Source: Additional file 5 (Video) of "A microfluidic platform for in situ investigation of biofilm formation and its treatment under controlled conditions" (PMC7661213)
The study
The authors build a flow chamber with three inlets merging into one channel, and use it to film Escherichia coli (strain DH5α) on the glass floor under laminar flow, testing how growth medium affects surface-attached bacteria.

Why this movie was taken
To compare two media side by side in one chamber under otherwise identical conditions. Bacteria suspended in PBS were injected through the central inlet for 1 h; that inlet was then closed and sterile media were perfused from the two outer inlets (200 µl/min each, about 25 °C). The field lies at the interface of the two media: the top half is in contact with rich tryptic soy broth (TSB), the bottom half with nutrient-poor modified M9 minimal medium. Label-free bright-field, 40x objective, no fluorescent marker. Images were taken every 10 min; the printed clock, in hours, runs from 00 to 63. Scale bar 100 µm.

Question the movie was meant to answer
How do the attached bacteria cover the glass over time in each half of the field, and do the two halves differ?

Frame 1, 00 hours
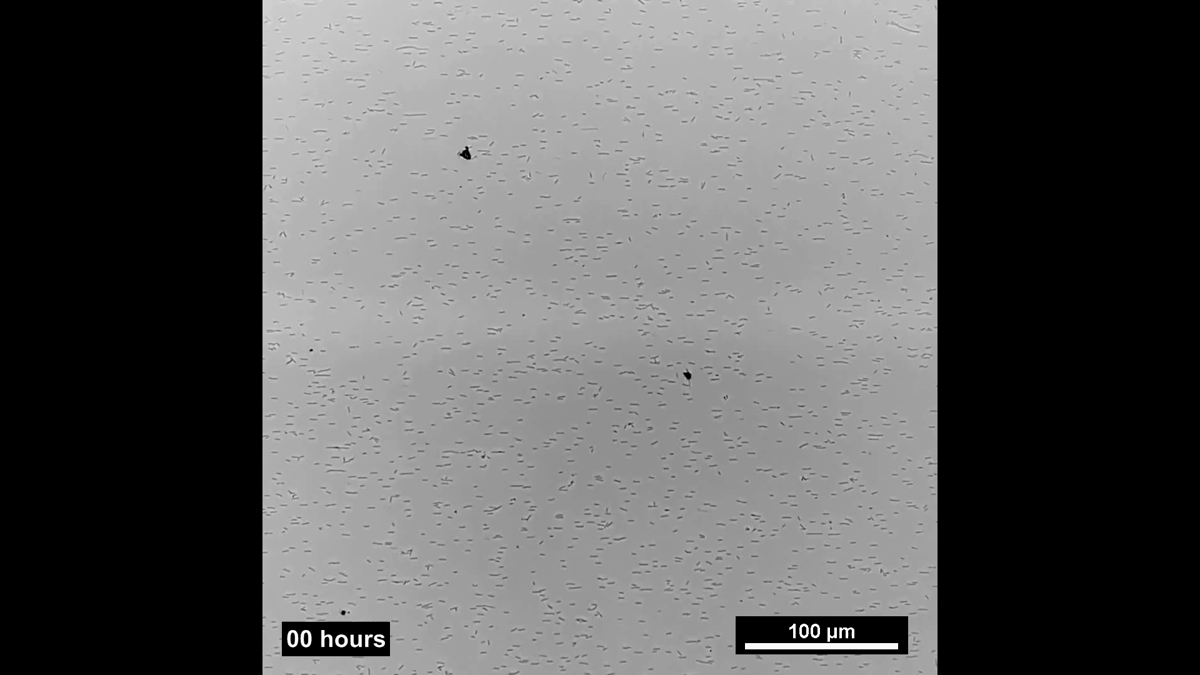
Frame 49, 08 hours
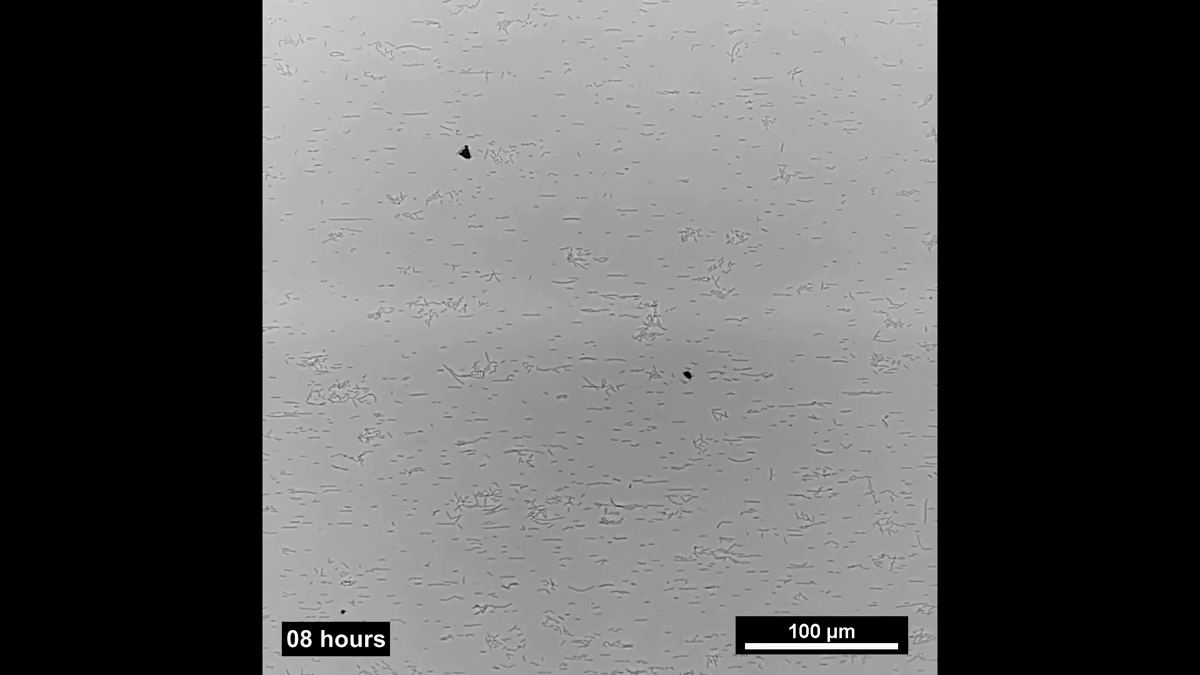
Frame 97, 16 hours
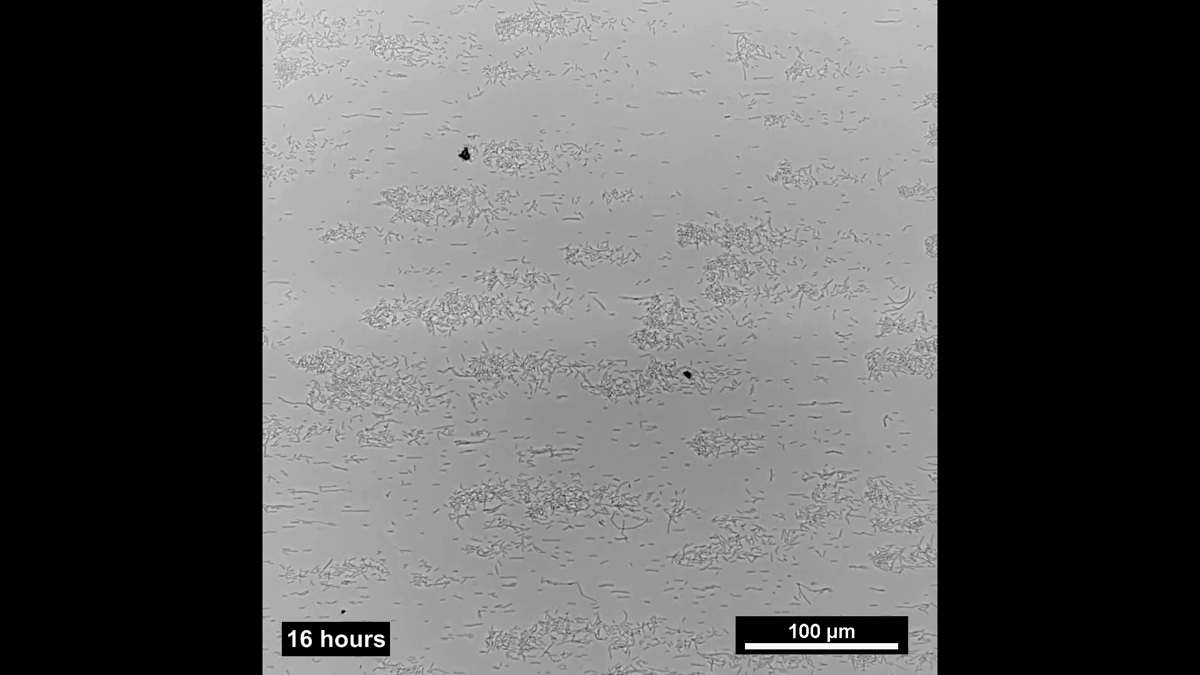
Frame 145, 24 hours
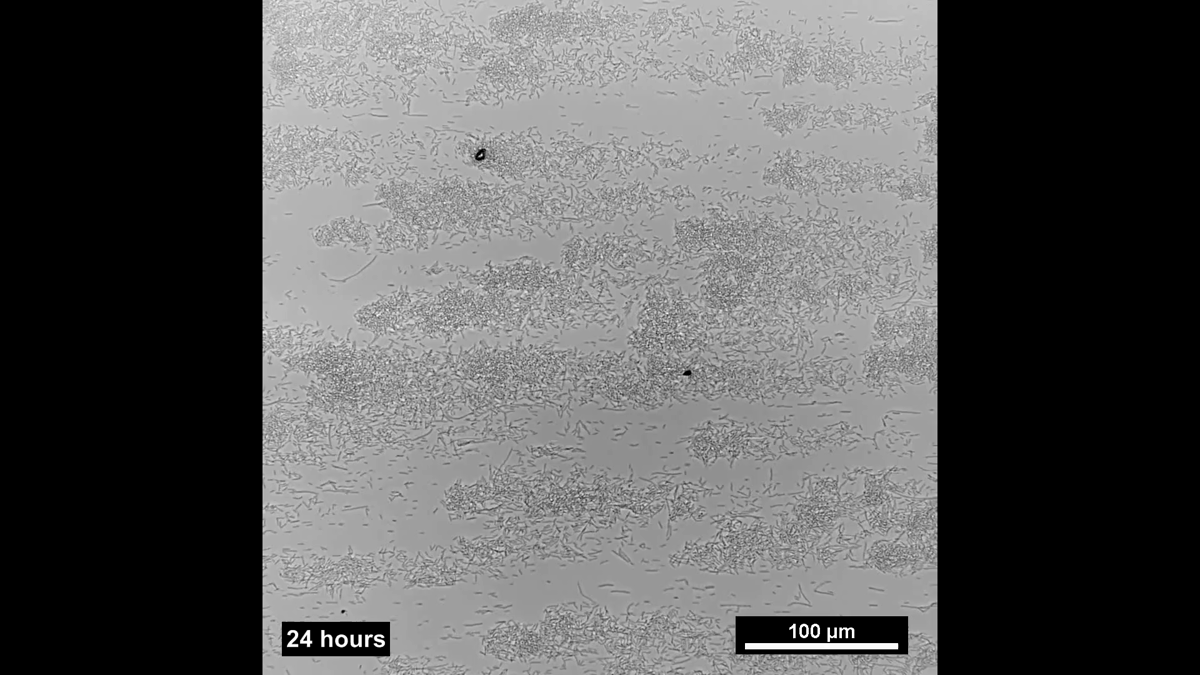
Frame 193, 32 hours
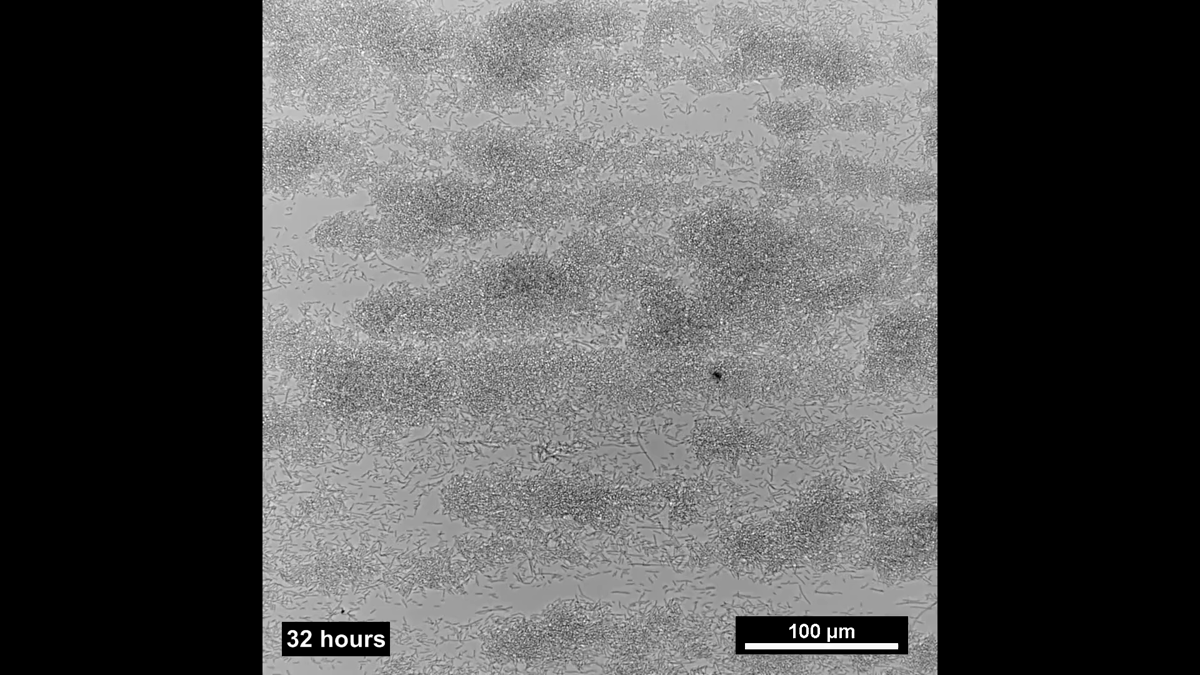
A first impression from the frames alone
Bacteria in the poor medium become longer, opposite to the usual nutrient-size relation. Within a few hours the M9 half shows more long flow-aligned rods, chains or filaments than the TSB half, where singles are mostly short. E. coli cells are usually smaller in poorer medium, so M9 growth alone should not lengthen them. DH5α is recA1, so classical SOS filamentation is unlikely. Remaining options are failed daughter separation, limited division caused by its auxotrophies, or selective loss of short cells from M9 and of long cells or chains from TSB.

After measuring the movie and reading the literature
Bacteria separate at longer length in poor medium
On one glass floor, attached E. coli in poor medium lost a daughter at a median length of 5.5 micrometres against 4.6 in rich broth, and the lasting length gap arose mostly because rich-broth cells became shorter, while poor-medium cells lengthened only for about two hours; whether division itself is delayed was not shown with a stain.

The first reader proposed that poor medium lengthens the cells. A length difference is real, but lasting lengthening is not, and both of the reader's refuters are partly met: length-matched objects elongate nearly equally in three of four bins, and a 4% difference exists at frame 1. No stain, width or second strain was available.

All cells came from one TSB-grown inoculum. Median length starts at 3.59 um (TSB half) and 3.73 um (M9 half). Both rise to frame 13 (4.23 and 5.02 um), then fall. By frame 49 M9 is near its start (3.93 um) and TSB below it (3.26 um). Thus the 20% gap comes mostly from shortening in rich medium, after a temporary lengthening that is larger in M9.

Objects in M9 lose a daughter at a median 5.48 um (697 events), in TSB at 4.64 um (629 events). All five TSB-side bands are below 4.9 um and all five bands from the interface down are above 5.2 um; splits within a half are null. The gap shrinks to 9% in frames 25-37. A mid-body dip is seen in 26% of 763 M9 objects of 5-6.5 um and 44% of 607 TSB objects. Simple chaining predicts more dips in M9, not fewer. However, the pre-split control dip is itself shallower in M9 (0.27 against 0.32), so a fixed cut may undercount there.

Selective loss contributes: short objects leave more often in M9 in four of four windows, long ones more often in TSB in three of four. Loss does not predict where dips appear. I conclude that separation at greater length in M9 is likely, and delayed division the best, not proven, reading.

One further pair agrees: File 3 (M9) separates at 5.45 um (228 events), File 4 (TSB) at 4.14 um (365), but File 3 starts longer and has a broad upper tail. Growth rate does not track length: M9 elongates slightly faster in the shared field and about three to four times slower in the separate one; this disagreement is unexplained.

The paper reports no lengths. Fig 4a shows longer M9 rods without comment. The nearest opened work, on PET, states the usual opposite rule and shortening with density; flow work describes divider states in one medium. Low ppGpp lengthens cells, so relA1 in DH5alpha (established knowledge) is a candidate cause, untested. What is new is the side-by-side measurement in this strain. Membrane staining, a relA+ strain and amino-acid-supplemented M9 would decide it.

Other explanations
(1) Selective loss. For: objects <3 um are lost more per step in M9 in all 4 time windows (4.5 vs 2.9%, 4.4 vs 3.3%, 4.1 vs 2.7%, 2.8 vs 1.9%); objects >6 um are lost more in TSB in 3 of 4 (1.6 vs 0.7%, 1.6 vs 1.3%, 1.0 vs 0.5%; reversed slightly, 0.89 vs 0.95%, in frames 25-37). Against: does not predict the length at which a dip appears. A real contributor; 0.15 as main cause.
(2) Daughters staying joined (chains). Predicts more constricted long objects in M9; found fewer in every length bin above 3.5 um in both pairs. But shallow or unresolved septa in M9 at 0.65 um pixels could hide joined cells. 0.15.
(3) Filamentation of the bulk. Lengths fall back and most long objects have dips. 0.05; smooth long rods remain a minority.
(4) Faster growth in M9. Mean elongation <6 um is higher in the M9 half in 4 of 4 windows (0.040 vs 0.033 in frames 9-15), but the pure fields show the reverse in 4 of 4 (0.008-0.014 M9, 0.030-0.042 TSB), with the same length difference. Not a consistent cause; the disagreement is unexplained.
(5) Optical or threshold artefact. M9-half contrast is slightly higher; the gap survives three thresholds and grows. It could explain the few per cent at frame 1 and part of the dip difference.
(6) Non-growing residents in TSB. Static share is similar in the two halves and at most 8% by frame 55, but median elongation falls to 0 in the TSB half, so slow cells may contribute to shortening there.

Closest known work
Nearest opened: PMC4604555 (passages), E. coli MG1655 on PET: medium sets size at low density, size falls as density rises; states the usual rule that rich medium gives longer cells. Same: attached cells shortening as colonies grow. Differs: LB, no M9 comparison in the passages read.
PMC11263347 (passages): attached E. coli in M9 under flow, dividers, lagged dividers and non-dividers, release after division. Differs: one medium, flow is the variable.
PMC10746185 (passages): less ppGpp, longer E. coli. A mechanism, in engineered strains, not on a surface.
PMC9884231, PMC5825171, PMC6923479: search listing only.
Left as new: side-by-side measurement that attached DH5alpha separates at greater length in M9 than TSB. Cell length varying with medium and density is known.

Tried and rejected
Matching by nearest centroid from frame 3: ambiguous after the frame 8-9 jump, replaced by overlap tracking over frames 9-49. A first batch segmentation gave no output and was split. Solid narrow objects only: same sign, smaller gap, M9 ends below its start. Searches for DH5alpha in minimal medium and for longer-in-poor-medium E. coli: no direct match. The modified M9 recipe (paper's ref. 30) was not recovered. Not run: dip test rescaled to each medium's pre-split depth, and by-eye audit of separation events.

